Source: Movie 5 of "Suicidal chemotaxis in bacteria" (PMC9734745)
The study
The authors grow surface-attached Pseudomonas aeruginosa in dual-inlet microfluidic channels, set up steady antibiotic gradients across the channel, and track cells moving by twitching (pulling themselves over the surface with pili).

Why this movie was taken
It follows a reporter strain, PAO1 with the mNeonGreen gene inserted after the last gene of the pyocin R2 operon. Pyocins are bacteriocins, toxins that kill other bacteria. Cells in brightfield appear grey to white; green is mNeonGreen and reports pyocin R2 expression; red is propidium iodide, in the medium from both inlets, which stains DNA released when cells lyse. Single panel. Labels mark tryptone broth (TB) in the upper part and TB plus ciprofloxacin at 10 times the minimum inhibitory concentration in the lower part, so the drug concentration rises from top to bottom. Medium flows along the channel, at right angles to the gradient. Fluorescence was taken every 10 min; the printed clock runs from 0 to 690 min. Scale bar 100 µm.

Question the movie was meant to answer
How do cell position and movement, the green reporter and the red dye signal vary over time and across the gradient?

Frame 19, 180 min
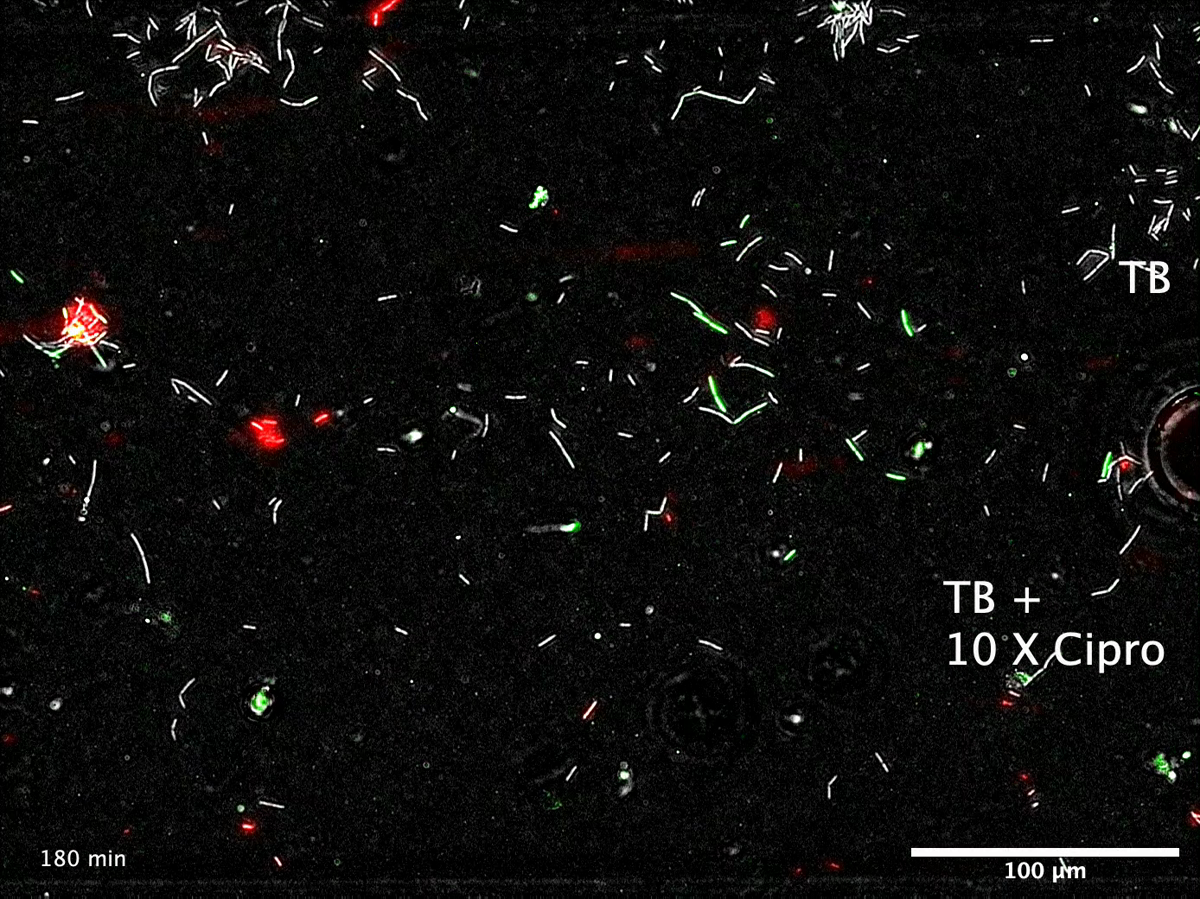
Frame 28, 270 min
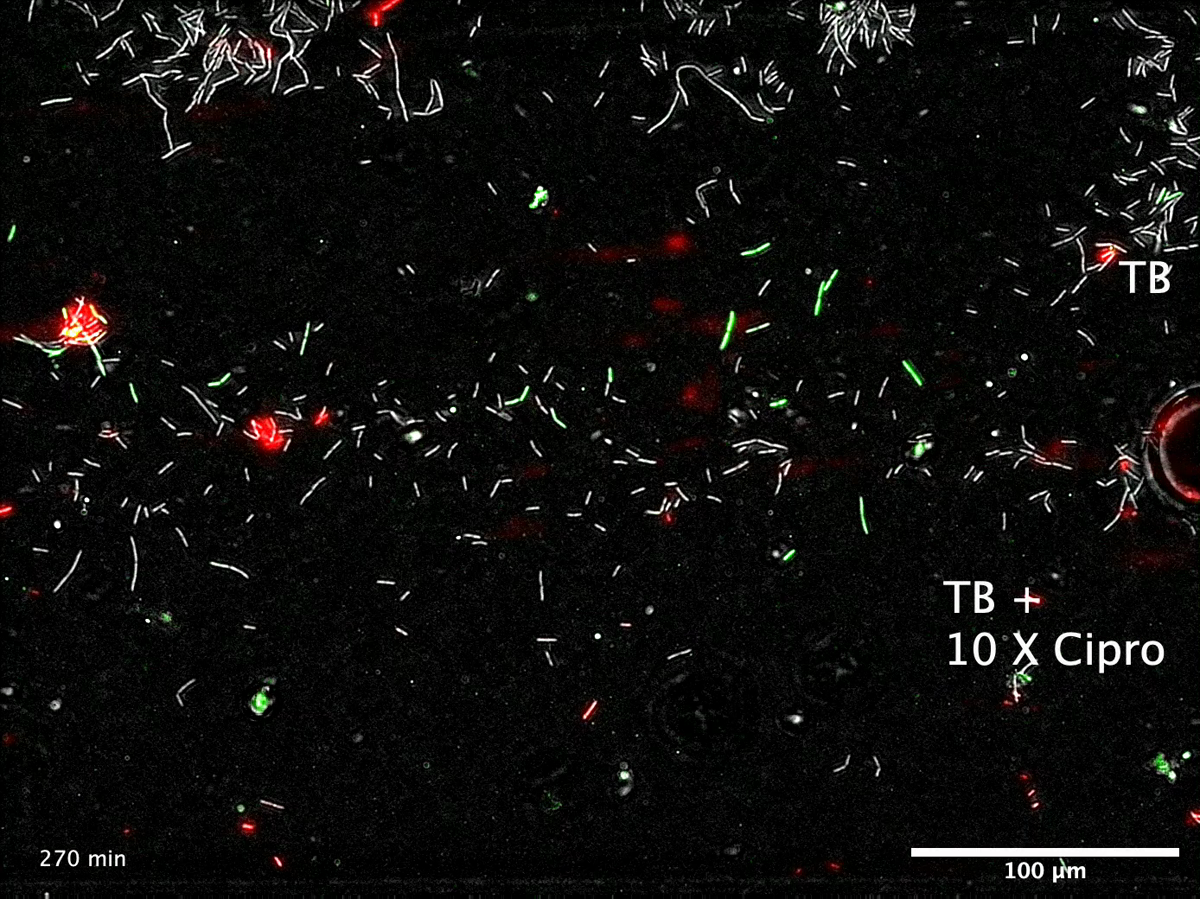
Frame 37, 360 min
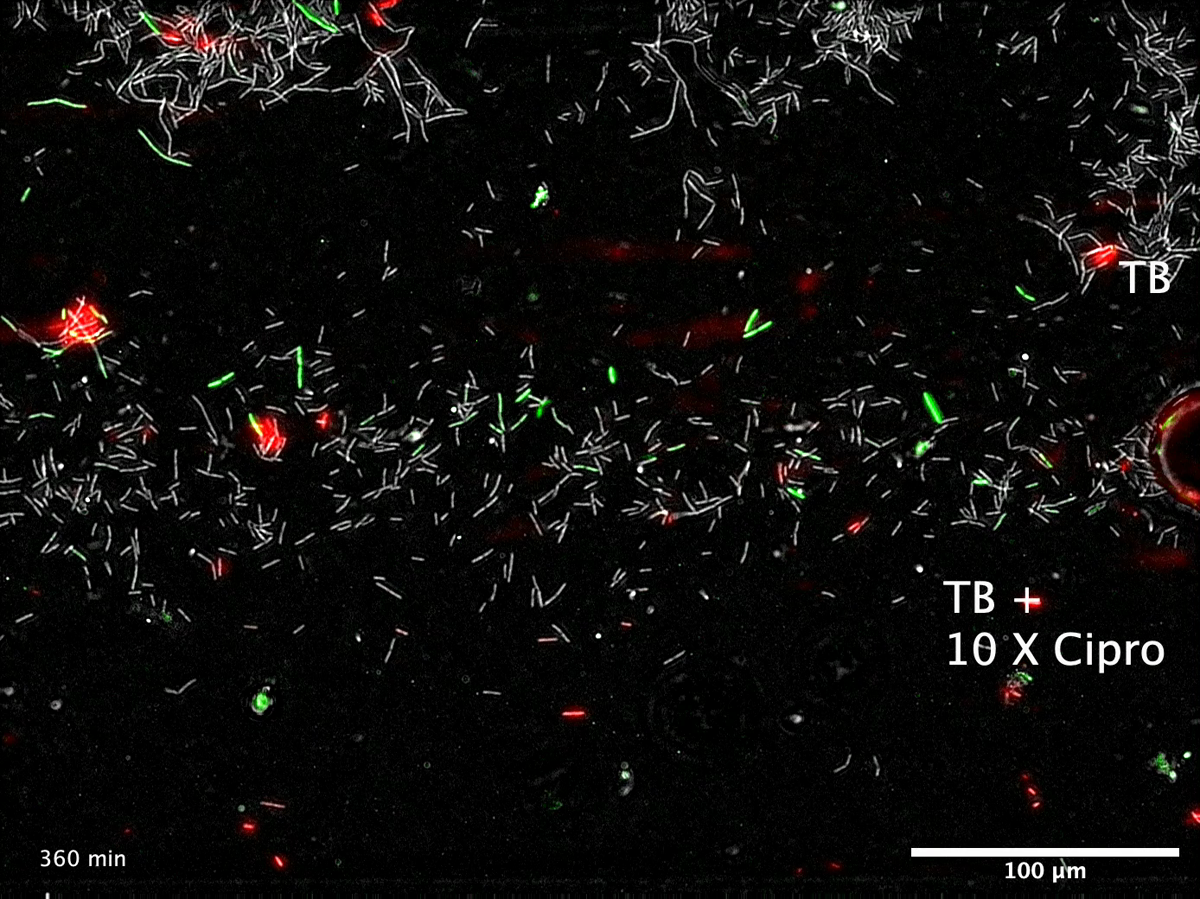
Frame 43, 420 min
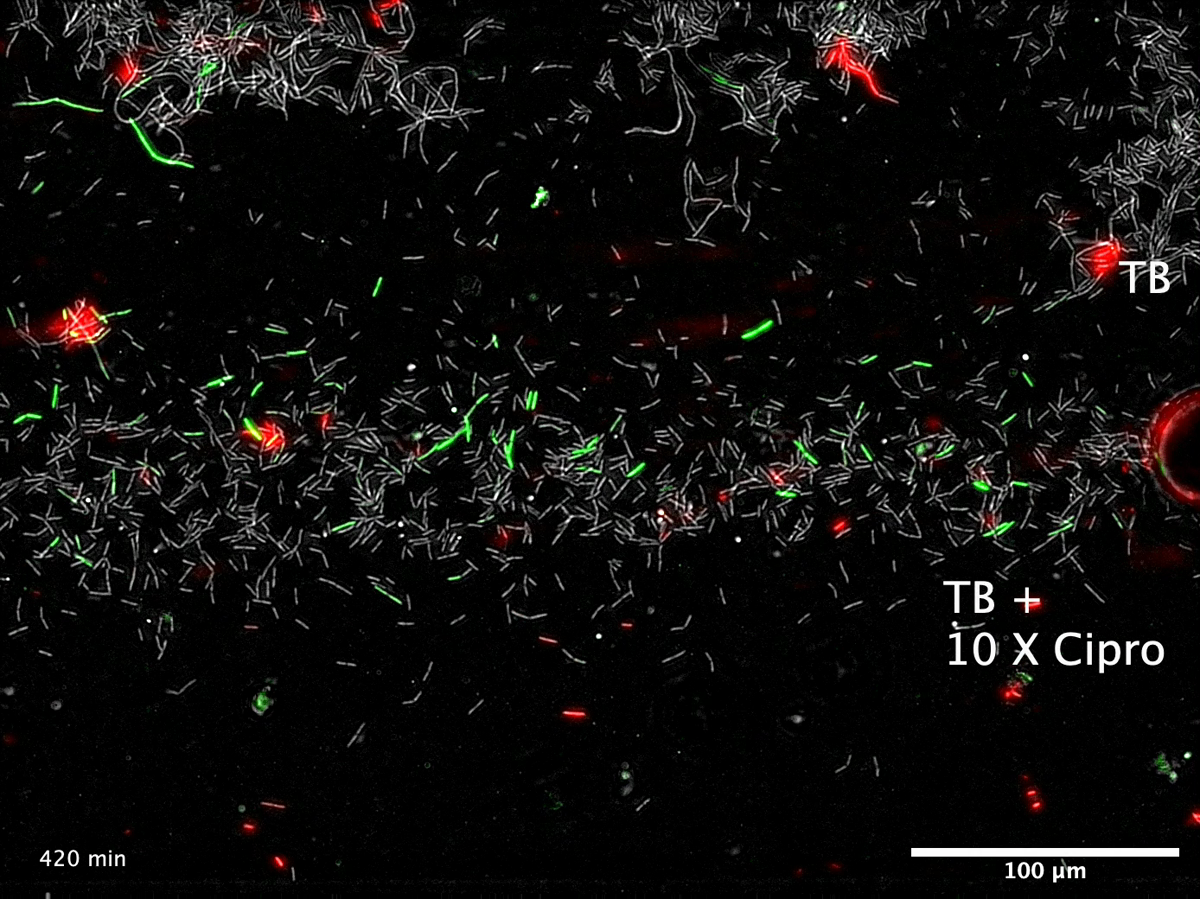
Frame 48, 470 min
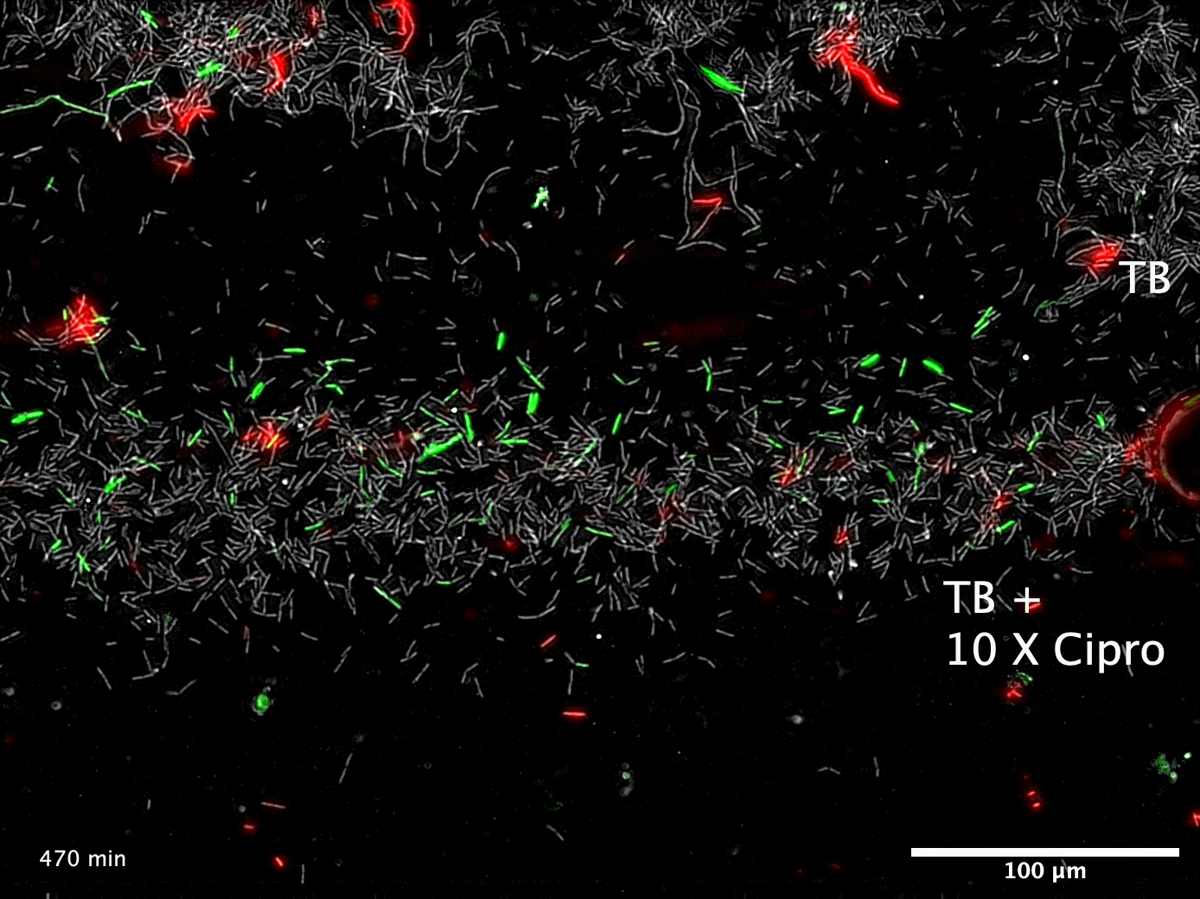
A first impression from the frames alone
The belt first forms in line with the pillar and at about its width, so it may be a wake or shedding stripe rather than a dose-selected zone. Seen: the belt of short rods fills in between about 230 and 390 min along the whole visible channel length. It is level with the pillar and roughly as wide (both about 50-60 µm by eye), and a sparse gap separates it from the low-drug microcolonies. Lysis clouds stretch away from the pillar, so the belt lies in its wake. Inference: cells shed from the pillar or upstream surfaces, or slower flow in the wake, could seed a narrow stripe of short, reporter-dark cells at one dose. Biased twitching alone should not produce a stripe matched to the pillar. My notes treated attachment as a contributor but did not link it to the pillar. This affects how much of the population shift can be credited to movement.

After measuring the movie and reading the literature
Belt level with divider tip; wake unproven
A belt of bacteria does form level with the "pillar", but that pillar is the tip of the wall where the two fluids meet, so it marks the drug midpoint by design, and this movie alone cannot tell a flow wake from an effect of dose.

What cannot be settled comes first. No movie shows this device without a pillar, with swapped inlets, or without any gradient, and landings were not measured in the pilG mutant. Cause is therefore inferred.

The reader's picture is right. From about 230 to 390 min a belt of rods fills the middle of the channel. At 410 min its edges lie 15-27 µm above and 27-47 µm below the centre of the round structure, itself about 50 µm tall. A sparse gap separates it from the drug-free colonies.

The structure is not a free pillar. Fig 1A shows it is the end of the wall dividing the inlets. Tip, 5X MIC line and steepest gradient share one line, so being level with the tip cannot tell a wake from a dose effect, and a belt that follows the drug midpoint rather than the tip cannot be sought here.

Other movies help partly. In Movie 1 the belt lies mostly on the drug side of the tip; in one drug-free supernatant gradient the stripe lies 11-28 µm toward plain medium. One pilG panel has no comparable belt by 1048 min; its complemented strain does. The published band reaches beyond 2000 µm. These favour a gradient-set position.

Other results cut the opposite way. Four of five clear cipro belts, including this one, are level with the tip. The PA14 belt is densest near it. The drug-free stripe starts at the tip. One cipro panel, in Movie 4, has no belt, which neither account predicts. I therefore put a gradient-set position at 0.65 and a wake as main cause at 0.15.

The worry about how much movement explains has some substance. PAO1 in Movies 1 and 2 drifts toward drug at 3-14 µm/h near the midline in 6 of 6 windows, yet net twitching flux was 1-26% of the gain in belt objects. Landings corrected for open area could be 15-65% of it, though raw landings nearly equal departures. Paired rods in the belt look like sister cells, but divisions were not counted, and cell splitting by the display, missed fast cells and crowding all bias these figures.

The source paper shows the belt in Fig 4D and describes accumulation of migrating cells. In the passages read I found no wake, landing or division budget. Leeward attachment on pillars is known (PMC7275075).

Verdict: observation confirmed; wake reading unproven and disfavoured; the alignment is built into the device.

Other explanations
1. Wake or shedding from the tip, main cause: about 0.15. For: level and width; a lee-side cluster from frame 1; PA14 and late main-movie density highest near the tip; no-drug stripe anchored at the tip; published leeward attachment. Against: Movie 1 offset, pilG absence, belt-free Movie 4 cipro panel, band beyond 2000 µm. The flow field near the tip was not measured.
2. Landing at the interface as the main cell source: about 0.2, overlapping with either cause. For: 9 of 17 isolated arrivals within ±25 µm; gross landings corrected for open area are 6-112 per window, or 15-65% of the gain in belt objects in 6 PAO1 windows of Movies 1 and 2. Against: raw landings minus departures are small (+1, +1, +7 in Movie 1; -11, +2, +6 in Movie 2 PAO1), and the midline landing bias is not general: in PA14 the -60..-25 µm band was usually as high or higher, and the Movie 4 supernatant panel showed none.
3. Twitching immigration as the sole source. For: directed drift. Against: net flux was 1-26% of the gain in 6 PAO1 windows of Movies 1 and 2 (10/39, 10/133, 3/292; 1.5/26, 10/110, 14/241) and 29% and 5% in the 2 gaining windows of the complemented strain; flux is underestimated.
4. Display artefact: rejected; resolved rods, repeated elsewhere.

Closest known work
PMC9734745 (source, opened): the same belt, described as migrating cells. PMC7275075 (opened, passages): flow makes swimming P. aeruginosa attach to the lee of 50-200 µm pillars; same species and obstacle scale, but on the pillar itself and without drug or a long floor stripe. PMC11371657 (opened, passages): same BioFlux device and twitching chemotaxis; notes that attachment, detachment and division change cell numbers. What is left as new is only the rough estimate that net twitching flux is small beside belt growth.

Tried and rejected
Isolated-arrival count without a persistence test: inflated. PA14 landings with the first threshold: missed small cells; the same script timed out before Movies 3-4. PA14 drift: standard errors as large as the means, not used. Late Movie 4 stripe widths (last two times): saturated. Window labels in checks are kept-frame indices (2 min for Movie 1, 3 min for Movie 4), not minutes. My early views stopped halfway or earlier and would have missed the Movie 1 belt. My first report's "3-10%" flux share and "8-14 µm/h" drift left out less favourable windows; the full ranges are given here.

